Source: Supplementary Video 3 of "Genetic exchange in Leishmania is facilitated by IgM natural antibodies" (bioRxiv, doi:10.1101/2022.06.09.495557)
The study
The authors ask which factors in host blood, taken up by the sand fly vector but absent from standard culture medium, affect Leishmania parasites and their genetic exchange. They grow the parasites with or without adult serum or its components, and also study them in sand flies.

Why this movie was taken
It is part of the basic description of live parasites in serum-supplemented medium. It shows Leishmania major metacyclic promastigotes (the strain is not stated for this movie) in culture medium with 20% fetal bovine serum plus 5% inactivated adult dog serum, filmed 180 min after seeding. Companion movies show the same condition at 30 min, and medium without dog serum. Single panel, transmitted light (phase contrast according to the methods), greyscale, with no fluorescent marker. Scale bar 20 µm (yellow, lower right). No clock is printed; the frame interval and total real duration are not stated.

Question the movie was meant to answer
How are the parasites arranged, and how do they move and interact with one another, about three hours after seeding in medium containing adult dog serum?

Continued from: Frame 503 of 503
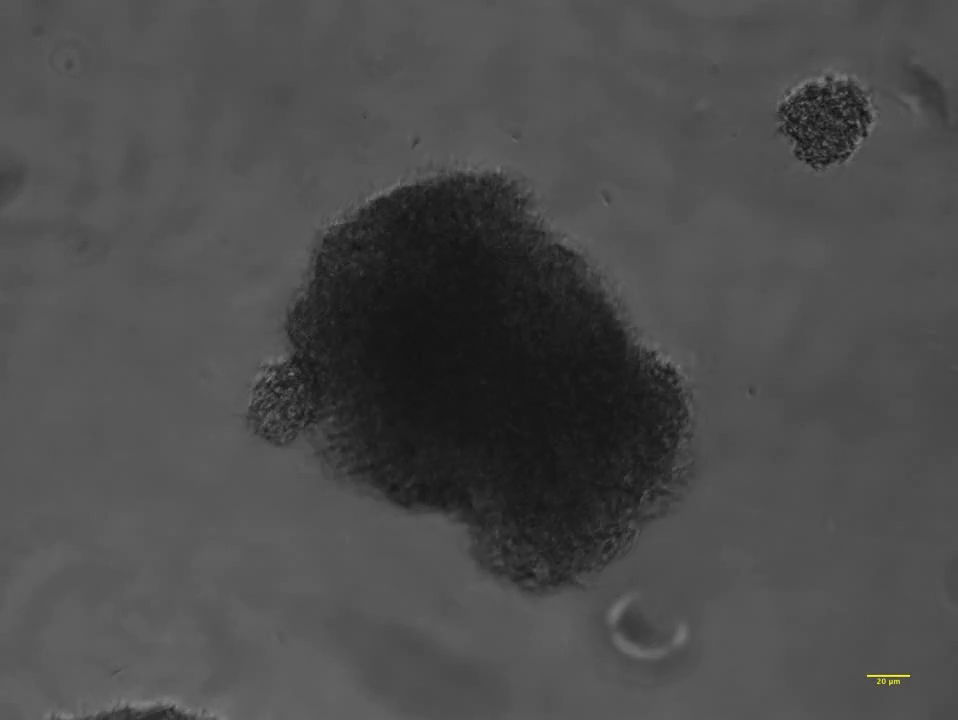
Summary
Three hours after seeding in dog serum, most visible *L. major* parasites are bound into multicellular clumps about 30–175 µm across, with few slender cells free (frame 1). Serum components, most likely IgM, which the study's supplement names as the clumping factor, probably bridge their surfaces. Flagella probably keep beating inside the clumps; with thrust in many directions, each clump wanders and deforms instead of swimming (frames 1–129).

Clumps grow by collision. By frame 193 the two largest are joined by a bridge, and the smallest rides onto the larger one's flank, probably attached. By frame 247 the bridge has widened to about 90 µm, and a small cluster has merged into the right-hand clump. The inner cleft of the fused mass then becomes a shallow hollow (frame 311), but rounding stays incomplete. Another cluster joins from below by frame 433. From about frame 420 to 442 everything shifts together and then stops abruptly, probably through flow or stage movement. The lower-left clump touches the mass late in frames 441–503. No clump visibly splits.

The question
The movie answers this partly. Arrangement is clear: the parasites are mainly in dense, many-layered clumps with granular, fringed edges, and few are free (frames 1–503). Interaction between clumps is also fairly clear: they meet, attach and reshape (frames 193, 247, 311 and 433), though overlap in depth remains possible, especially for the smallest clump and the final contact at frame 503.

Movement is less clear. Clumps move independently and change outline, and their internal texture keeps changing, but flagellar beats cannot be followed, currents and rolling contribute an unknown amount, and speeds cannot be given without a frame interval. In the serum-free companion at 30 min, parasites are separate with long, bending flagella, while the 30-min serum companion already shows small rosette-like clumps. That supports a serum effect, though no serum-free movie at 180 min was compared. Genetic exchange cannot be judged.

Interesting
1. Clumps behave somewhat like sticky fluids. The small cluster rounds into its partner within one interval (frames 193–247), whereas the large mass still has waists and notches at frame 503. Its longest dimension nevertheless falls from about 260 to 220 µm between frames 193 and 433, so slow rounding continues. Bonds may break and re-form while flagella roughen the surface. Moderately sure of reshaping, unsure of mechanism. Test: track sparsely labelled cells in three dimensions, with and without paralysed-flagellum mutants.

2. Growth appears one-way here: several joins and no splitting, despite probable flagellar pushing, although single cells leaving could be missed. It is not permanent: the study's supplement reports that clumps last 24–36 h, then dissociate and release viable parasites. Moderately sure. Test: dilute or wash out serum, deplete IgM or add it back, and measure detachment.

3. Fusion brings separate groups of parasites together, which could expose different genotypes to one another. Whether they intermix, or cells in the opaque core stay healthy, is unknown; this is speculative. Test: fuse differently labelled clumps, image mixing with a viability dye, and score double-drug-resistant hybrids.

